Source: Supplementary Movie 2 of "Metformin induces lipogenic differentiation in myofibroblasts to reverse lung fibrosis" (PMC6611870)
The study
The authors use primary lung fibroblasts from patients with idiopathic pulmonary fibrosis (IPF), cultured lung slices and mice to test how the antidiabetic drug metformin and the profibrotic factor TGFβ1 affect fibroblast state, including collagen production and lipid content.

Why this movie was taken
It is one of three matched time-lapses of human IPF lung fibroblasts (vehicle, TGFβ1, metformin). This one is the recombinant human TGFβ1 condition (listed concentration 2 ng/mL). The live-cell dye LipidTOX red, which stains neutral lipid, was added immediately after treatment. Single panel: greyscale brightfield image of the cells with the red LipidTOX fluorescence overlaid. Cells were kept at 37 °C and 5% CO2 on the microscope and imaged every 1 h. The legend states 68 h; the printed clock (days:hours:minutes:seconds, top right) runs from 0 to about 65 h in the last usable frame. Scale bar 100 µm.

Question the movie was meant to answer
Do the shape of the cells and their neutral lipid staining change over time under TGFβ1, and if so, how and when?

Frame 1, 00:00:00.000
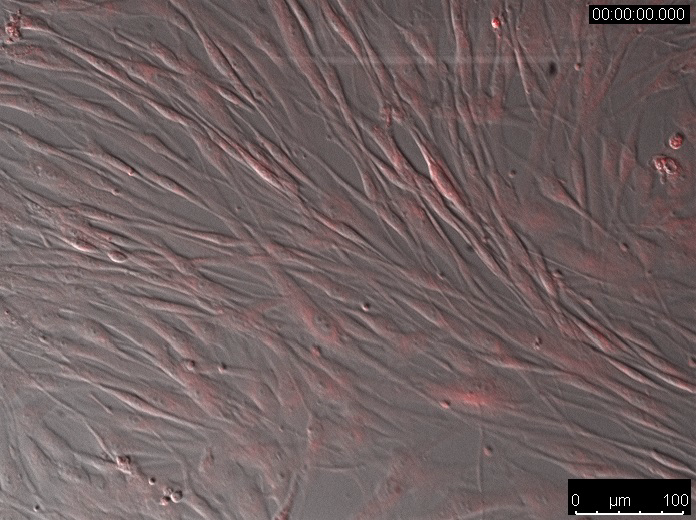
These IPF lung fibroblasts form a crowded, co-aligned sheet and have probably had too little time with TGFβ1 to respond, so this frame serves as the baseline. Long bipolar cells lie side by side in sweeping bundles, as crowded fibroblasts do when contacts with neighbours guide their orientation. A few flatter, broader cells occupy the looser areas.

In lung fibroblasts generally, TGFβ1 receptors activate SMAD2/3, which raises collagen and α-smooth muscle actin expression and pushes cells toward a contractile myofibroblast state. Lipid-storing lipofibroblasts lie toward the other end of this range: they pack triglycerides and sterol esters into droplets, a programme supported by PPARγ and opposed by TGFβ1. The experiment asks whether TGFβ1 alters shape and neutral lipid together over nearly three days.

LipidTOX is already weakly present in most cell bodies, stronger in a few spindle cells within the bundles, but it is diffuse, with few droplets resolvable. Because the dye has just been added, this could be early uptake into membranes and small lipid stores rather than true storage; out-of-focus cells would also blur it. The brightest compact signals sit in rounded, granular clusters, probably dying cells or debris that bind dye, so they should not be counted as lipid-storing fibroblasts.

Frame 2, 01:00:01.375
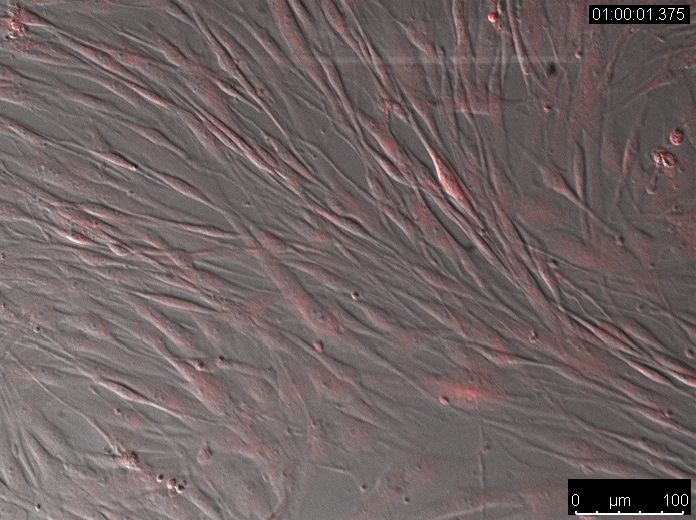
In this first hour the fibroblasts keep their bipolar shape and shared alignment, while individual cells shift and slide along their neighbours. Cell bodies in the central bundles have changed position relative to one another, probably through ordinary actomyosin-driven crawling guided by contacts. SMAD signalling can begin within an hour of TGFβ1 exposure in fibroblasts generally, but building a new contractile and matrix apparatus takes many hours to days, so this movement need not be a TGFβ1 effect.

LipidTOX signal over the whole field drops by about a fifth, but most of that loss is a veil shared by the gaps between cells; the stain that cells hold above it hardly changes. Unbound dye leaving the medium or bleaching could thin the veil. Against this, a few cells brighten, notably one thick spindle cell in the upper bundle and, slightly, a granular group at the left, while a neighbouring bundle that was bright at baseline weakens. Local dye uptake, plus cells moving and changing thickness or focus, explains this unevenness better than new triglyceride storage. The broad, flat cells remain spread, with no clear increase in droplets.

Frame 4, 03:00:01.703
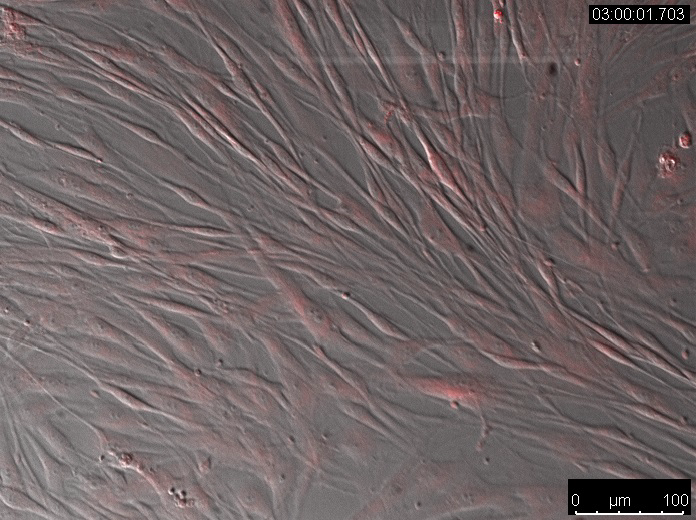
The fibroblasts keep crawling along one another without changing state: they are still slender and bipolar, and the bundles keep their direction while single cell bodies slide and neighbours overlap differently. Contact guidance probably channels each cell's actomyosin-driven movement along the shared axis, so positions change but tissue order does not. No general flattening or widening suggests a myofibroblast shape yet, as expected only three hours into TGFβ1.

LipidTOX has not built up. The thick spindle cell in the upper bundle, prominent at one hour, fades progressively and looks slimmer, and the granular group at the left also dims. The fading could reflect dye redistribution, bleaching or a change in cell thickness or focus, so it is not evidence of lipolysis. By contrast, one broad cell beside the lower bundle stays bright throughout as its outline draws out along its neighbours. That persistence suggests a real difference between cells in lipid or dye content, probably predating treatment.

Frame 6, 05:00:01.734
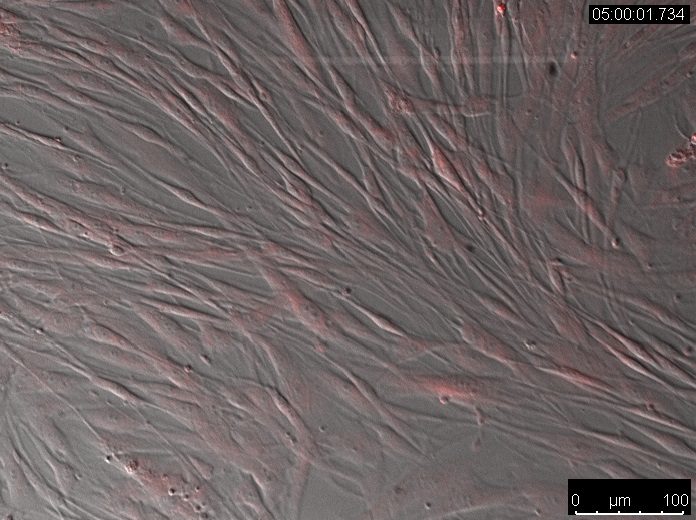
The fibroblasts keep remodelling one by one within a stable, aligned sheet, and a few now show broader bodies. In the lower bundle, near the persistently LipidTOX-bright cell, a cell body widens and develops a blunt end over two hours where slender profiles lay before. This could be increased adhesion and spreading, or a cell changing its overlap with neighbours as it crawls. Early cytoskeletal responses to TGFβ1 are possible, but most cells remain spindle-shaped, so this is not a population-wide myofibroblast transition.

At four hours, a rounded, refractile body appears beside a second compact one in the left-hand bundle, and neither stands out by five. This is probably a cell dividing and its daughters respreading, although brief retraction is possible in hourly frames.

LipidTOX stays diffuse without a sustained rise or clear new droplets. The bright broad cell remains distinct but slightly dimmer, giving no evidence yet of lipid storage or droplet breakdown.

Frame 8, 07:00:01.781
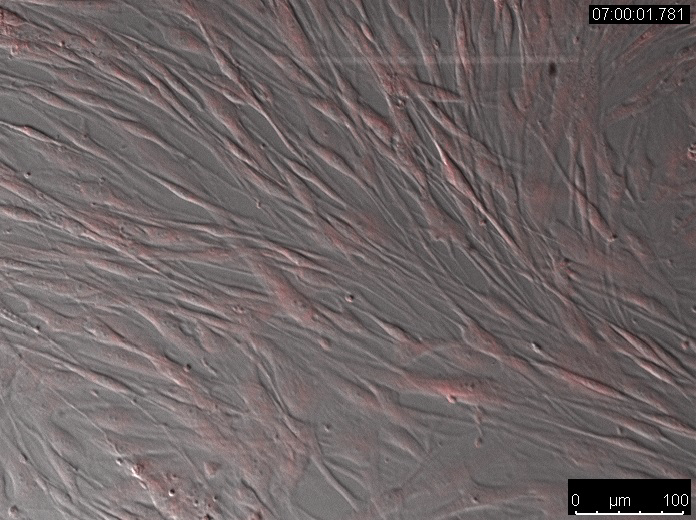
The fibroblasts are still reshaping individually, by extending and retracting along their neighbours, without a shared shift toward a myofibroblast shape. In the upper central bundle, a LipidTOX-positive cell with a wedge-shaped body draws out progressively into a long, narrow spindle. Just below it, a broader cell advances a blunt, irregular front, probably a lamellipodium, while a cell lying across the bundle shortens and tilts. Such opposite changes among close neighbours fit ordinary crawling, with actin-driven protrusion and myosin-driven retraction, better than a uniform TGFβ1 response.

In the left-hand bundle, a small rounded body present since the start sinks back among the aligned cells by seven hours, probably by respreading; it lies apart from the pair that appeared at four hours, so it does not weaken the case for division there.

LipidTOX stays diffuse, with no sustained rise or clear new droplets; the broad cell in the lower bundle remains distinct but slightly dimmer. The brightest compact body at the upper edge disappears, and the granular cluster at the right shifts mostly out of view, supporting loosely attached debris or dying cells.

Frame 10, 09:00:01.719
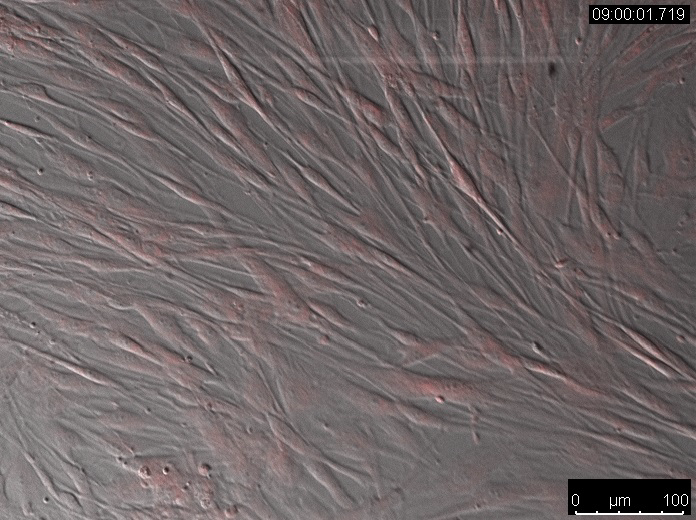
The fibroblasts still alternate between extending and retracting along their neighbours, and the sheet as a whole has not moved toward a myofibroblast shape. The broad cell in the upper central bundle, which was advancing a blunt front at seven hours, pulls that edge back, mostly in the second hour. Its protrusion was probably a transient lamellipodium whose adhesions did not hold. The tapered end of the neighbour lying across the bundle also disappears among the aligned cells, by retraction or overlap. Long bipolar shapes still dominate, so any TGFβ1-driven building of contractile machinery is not yet visible as general widening.

LipidTOX is diffuse and steadily fading: by nine hours the cells hold over a third less signal above the background than at the start, without clear droplets having come or gone. One upper-bundle cell keeps a patch over its thick central body, probably membranes or small lipid stores around the nucleus, while the broad lower-bundle cell stays distinct but loses about a quarter of its brightness in these two hours. Bleaching or dye loss could cause such a smooth fade, so it does not show that stored lipid is being used. The granular cluster at the lower left loosens into separate rounded bodies, as expected of poorly attached dying cells or debris.

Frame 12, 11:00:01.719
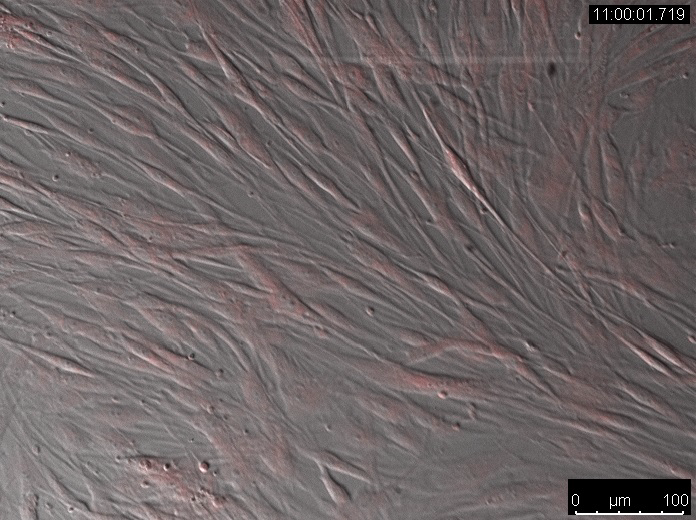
The fibroblasts keep exchanging positions within the aligned sheet, still without a collective TGFβ1 shape response. In the upper central bundle, cells that crossed or overlapped at nine hours are partly separated and more parallel by eleven, probably because crawling cells steer along their neighbours. One LipidTOX-positive spindle there keeps a thick central body at ten hours, then slims by eleven, with long, thin processes throughout, so body thickness rises and falls within hours and need not mean myofibroblast spreading. Near the lower edge, a long, slender profile gives way to a shorter, blunt-ended, wedge-shaped cell, probably as a trailing process retracts, although overlap could hide part of it.

LipidTOX stays diffuse, with no general gain in droplets. A patch in a thick upper-bundle cell weakens over the two hours as that body changes shape and position, whereas the broad lower-bundle cell remains distinct but dimmer. Thickness, focus or bleaching could explain both, so neither shows lipid breakdown. The clustered rounded bodies at the lower left persist and remain poor evidence of fibroblast storage.

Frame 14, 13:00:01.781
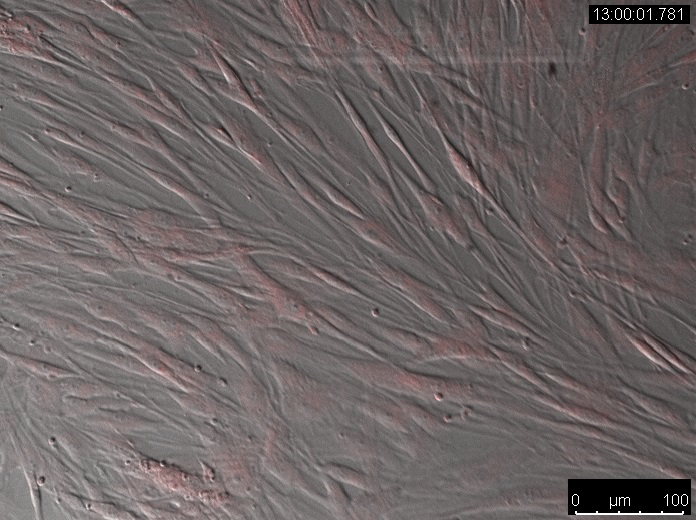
The fibroblasts are regrouping along their shared axis, packing into tighter strands and leaving clearer gaps between them, with no collective move toward a myofibroblast shape. In the upper central bundle, overlapping cells separate over the two hours, so that two slender spindles stand clear by thirteen hours. Beside them, a neighbour gathers into a broader, irregular body, mostly in the first hour. Crawling and process retraction probably explain both; TGFβ1 may be strengthening actomyosin pull by now, but opposite shape changes in adjacent cells do not show it.

LipidTOX remains diffuse, without general droplet gain. The thick, bright spindle in the upper bundle keeps its signal as its upper process becomes less prominent, while the broad lower-bundle cell blends further into its surroundings. A cell near the right edge brightens at twelve hours but not at thirteen, too brief to suggest storage. The lower-left cluster loses its largest round body within an hour, consistent with weakly attached debris.

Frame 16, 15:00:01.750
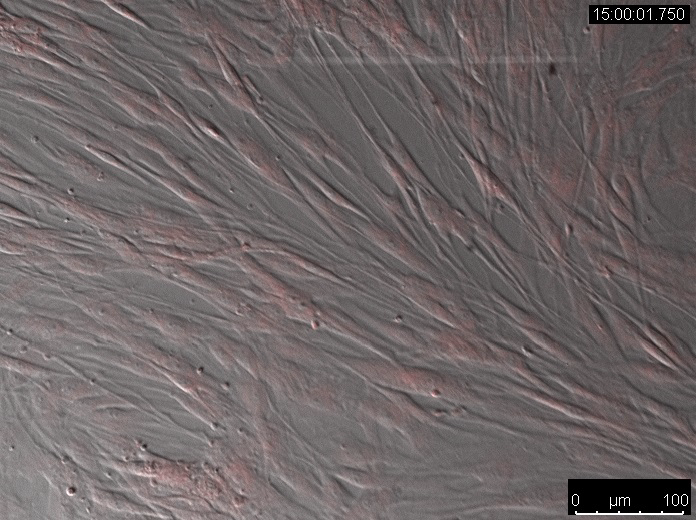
The fibroblasts are opening wider gaps within the aligned sheet as they travel along their strands, and the sheet's relief has begun to sink, by about a tenth since nine hours. Softer cell edges across the sheet may be the first sign of cells thinning and spreading, though the change is still small. In the upper central bundle, the two slender spindles that stood clear at thirteen hours move their bodies tens of micrometres along the shared axis toward the broad, irregular neighbour, leaving long thin processes behind. This is probably contact-guided crawling in which the cell body advances faster than the rear adhesions release.

The irregular cell keeps its broad body over both hours and extends a thin process across the gap toward the next strand, so its earlier broadening was not a fleeting retraction. The thick spindle beside that gap becomes more wedge-shaped, its lower end narrowing into fine extensions. TGFβ1-strengthened contractility could help pull strands apart, but crawling alone would suffice.

LipidTOX stays diffuse: the thick spindle remains positive but no brighter, and the right-edge spindle dims as its outline changes, with no clear droplet gain.

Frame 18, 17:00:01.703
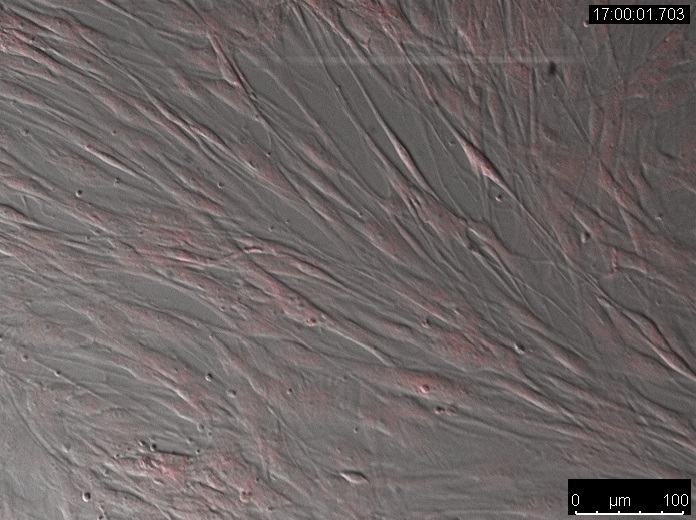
The fibroblasts keep sorting into separate strands, and a few gather into compact spindles while the sheet around them slowly loses relief. The thick LipidTOX-positive cell beside the central gap changes from a wedge with several fine extensions to a narrower body that tapers into one long process, mostly in the first hour. This probably reflects loss of side adhesions and alignment of its actomyosin along one axis. Across the gap, the irregular cell pushes a broad lobe along its earlier thin process, so that bridge probably guided, or at least preceded, forward movement. Near the lower edge, a wedge-shaped cell shortens into a small, sharply outlined spindle by seventeen hours; retraction before moving, dividing or detaching are all possible.

TGFβ1 may favour contractility, but compact and spreading cells still lie side by side, so any shared thinning is gradual and does not yet look like a uniform myofibroblast change.

LipidTOX remains diffuse. The thick spindle's signal looks more concentrated as its body narrows, probably because of geometry rather than new lipid. A brighter spot over the lower bundle lies in a rounded body that was already there, so it is not convincing droplet formation.

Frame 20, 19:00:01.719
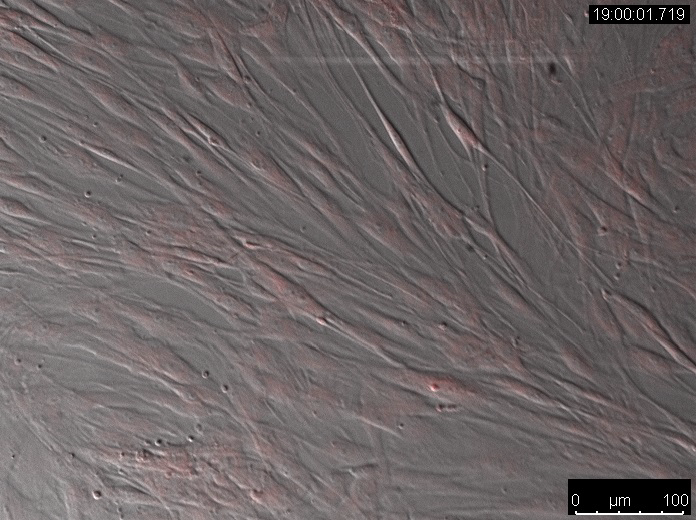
The fibroblasts are trading side contacts for processes that follow their strands, while the sheet becomes lower in relief, by about a fifth since nine hours, so cells are probably thinning even as the mobile ones stay spindle-shaped. The irregular cell beside the central gap withdraws its thin bridge within the first hour, then narrows along its own strand, so that bridge did not guide lasting forward movement as I suggested. Across the gap, the thick LipidTOX-positive spindle moves its body roughly 30 µm up its axis, trailing a long process; by nineteen hours a second process from its lower end crosses toward the irregular cell's strand. Contact-guided crawling with slow rear release probably explains this, though TGFβ1 could strengthen adhesion and tension.

In the upper left bundle, a cell that was flat at seventeen hours is replaced at eighteen by a round, LipidTOX-rich body about 20 µm across, still tied to its strand at both sides and with dark material at its centre. It is gone by nineteen. This is probably a fibroblast in mitosis, its dark centre perhaps condensed chromosomes, so TGFβ1 has not stopped every cell from dividing. Near the lower edge, the compact spindle flattens and loses its sharp outline, favouring respreading.

LipidTOX stays diffuse; the lower-bundle bright spot persists and shifts slightly, but remains isolated.

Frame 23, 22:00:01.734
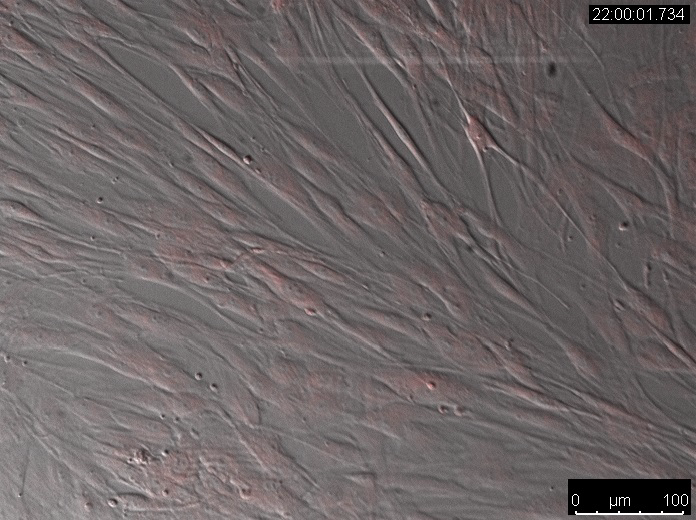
The fibroblast beside the central gap turns from a forked spindle into a tripolar cell under tension, probably because it stays anchored along two paths at once. At 19 hours its two lower processes left from a fork below the body. By 21 hours the body has broadened into that fork, and by 22 it is compact, with one process running back up and two diverging below. The concave edges between straight processes suggest actomyosin pulling against separate adhesions. The process that crosses the gap persists, unlike the neighbour's earlier bridge. TGFβ1 could strengthen these adhesions, but a crawling cell choosing between two routes would look the same.

Elsewhere the strands separate further: a clear gap opens in the upper left bundle while its cells stay long and narrow. The sheet's relief keeps sinking, now by nearly a quarter since nine hours, as expected if many cells are slowly thinning and spreading.

LipidTOX stays diffuse. It looks denser in the tripolar cell's compact body, probably through thickness, and the isolated lower-bundle spot persists without more appearing around it.

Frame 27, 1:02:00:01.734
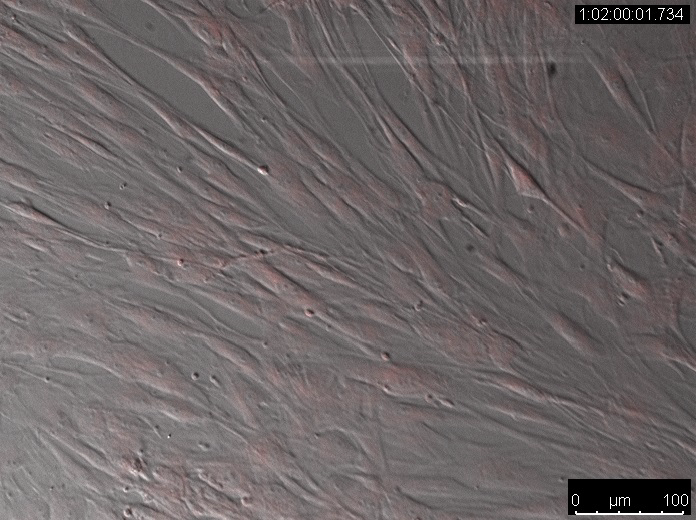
The tripolar fibroblast resolves its tug-of-war by committing to the route across the central gap. Its side process fades from view within the first hour, probably as that adhesion releases, and the body then travels about 60 µm in four hours along the remaining process. By 24 hours, a broad, ragged edge spreads beside the process, probably a lamellipodium; by 26 this has tightened into a wedge leading into one long extension. The earlier tripolar shape was therefore a stage in steering, rather than stable myofibroblast-like anchorage, although TGFβ1 could still raise tension. The upper-left gap remains open between slender cells, and around these mobile cells the sheet has lost about a quarter of its original relief, so the thinning continues slowly.

LipidTOX remains diffuse, with no general droplet gain, and cells now hold about half the signal they started with. The isolated lower-bundle spot moves several tens of micrometres with its rounded body and loses most of its signal by 26 hours. This supports an attached or carried particle rather than growing lipid storage.

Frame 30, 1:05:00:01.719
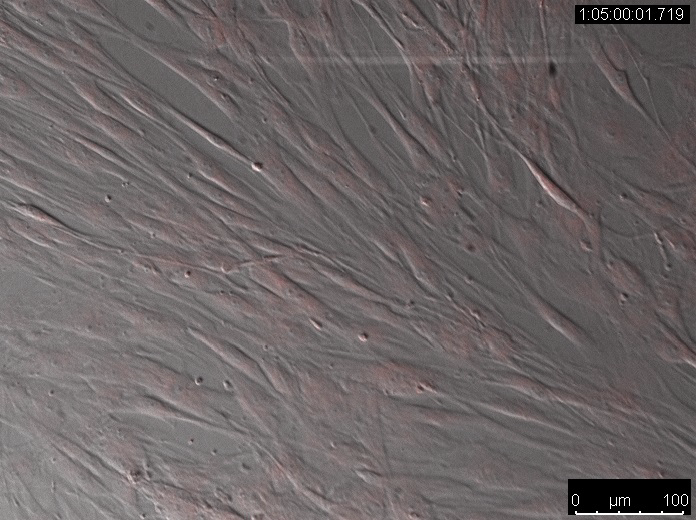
The fibroblast crossing the central gap now pulls itself into a single-axis spindle, as expected once its competing adhesion has released. Its wedge-shaped body narrows steadily and advances about 30 µm in three hours, somewhat slower than before, while a long, straight process stretches out behind. Its front merges with a faint, flatter area ahead, so I cannot tell whether it is spreading there or sliding over a neighbour. This polarised crawling is the opposite of a fixed, broad myofibroblast shape.

To the left of this cell, a slender refractile body loses its tail in the first hour, is compact by 28 hours and gives way to small separate bodies by 29. This could be fragmentation of a dying cell or detaching debris; division is possible but unproven.

LipidTOX looks denser in the spindle, probably because the body is thicker and narrower. One of the small bodies is also stained, but this is poor evidence of storage. The rest of the aligned sheet pauses: its relief, already about a quarter below the start, barely changes over these three hours, and droplets do not increase.

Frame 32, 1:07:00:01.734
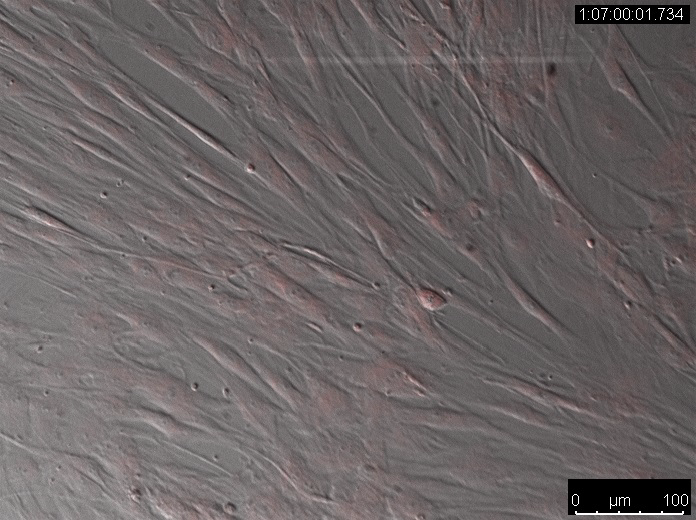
A fibroblast in the central bundle rounds up between 30 and 31 hours, probably to enter mitosis. Its compact, LipidTOX-rich body appears where a flat, ragged, stained area lay before, with fine strands still radiating from it, as expected of retraction fibres holding a dividing cell in place. Retraction before death is possible, and later frames should tell.

Nearby, the small bodies seen at 29 hours spread rather than scatter: one lengthens into a stained, bipolar cell while its partner forms a small, ruffled one. This favours division with daughters reattaching over the fragmentation I suggested earlier. TGFβ1 has therefore probably not stopped these cells cycling.

The spindle crossing the central gap stalls and becomes flatter, while the slender cell below backs up its strand by roughly 30 µm, mostly in the second hour.

LipidTOX is brightest in the rounded cell, probably because its cytoplasm is thicker. Droplets have not clearly increased elsewhere, and most cells stay long and narrow.

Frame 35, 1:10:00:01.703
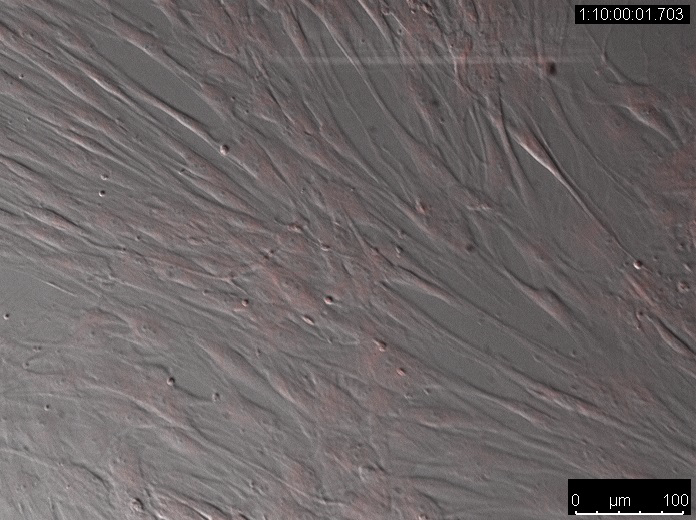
The rounded fibroblast in the central bundle survives and respreads, which argues against the death I allowed for earlier. Within an hour its compact body gives way to a forked, LipidTOX-positive patch with pointed extensions, and by 33 hours a flat spindle lies in that spot. Mitotic exit probably explains this, but overlap with neighbours hides whether there are two daughters, so transient retraction remains possible. The strong LipidTOX signal disperses as the cell flattens, supporting cell thickness rather than lipid storage as its cause.

The spindle by the central gap reverses: its body slips back roughly 25 µm while a long, straight process stretches ahead, so it has probably swapped which end leads or is held under tension between two anchorages. In the upper-left gap, a slender cell's tip retracts about 30 µm, mostly by 33 hours, with a small round body attached.

The slender cell below the central gap broadens in the last hour, and the sheet's relief is sinking again, to about 30% below its level in the first nine hours. Gradual thinning and spreading of many cells probably explains this, and it may be how a slow TGFβ1 response looks here. Droplets still do not increase.

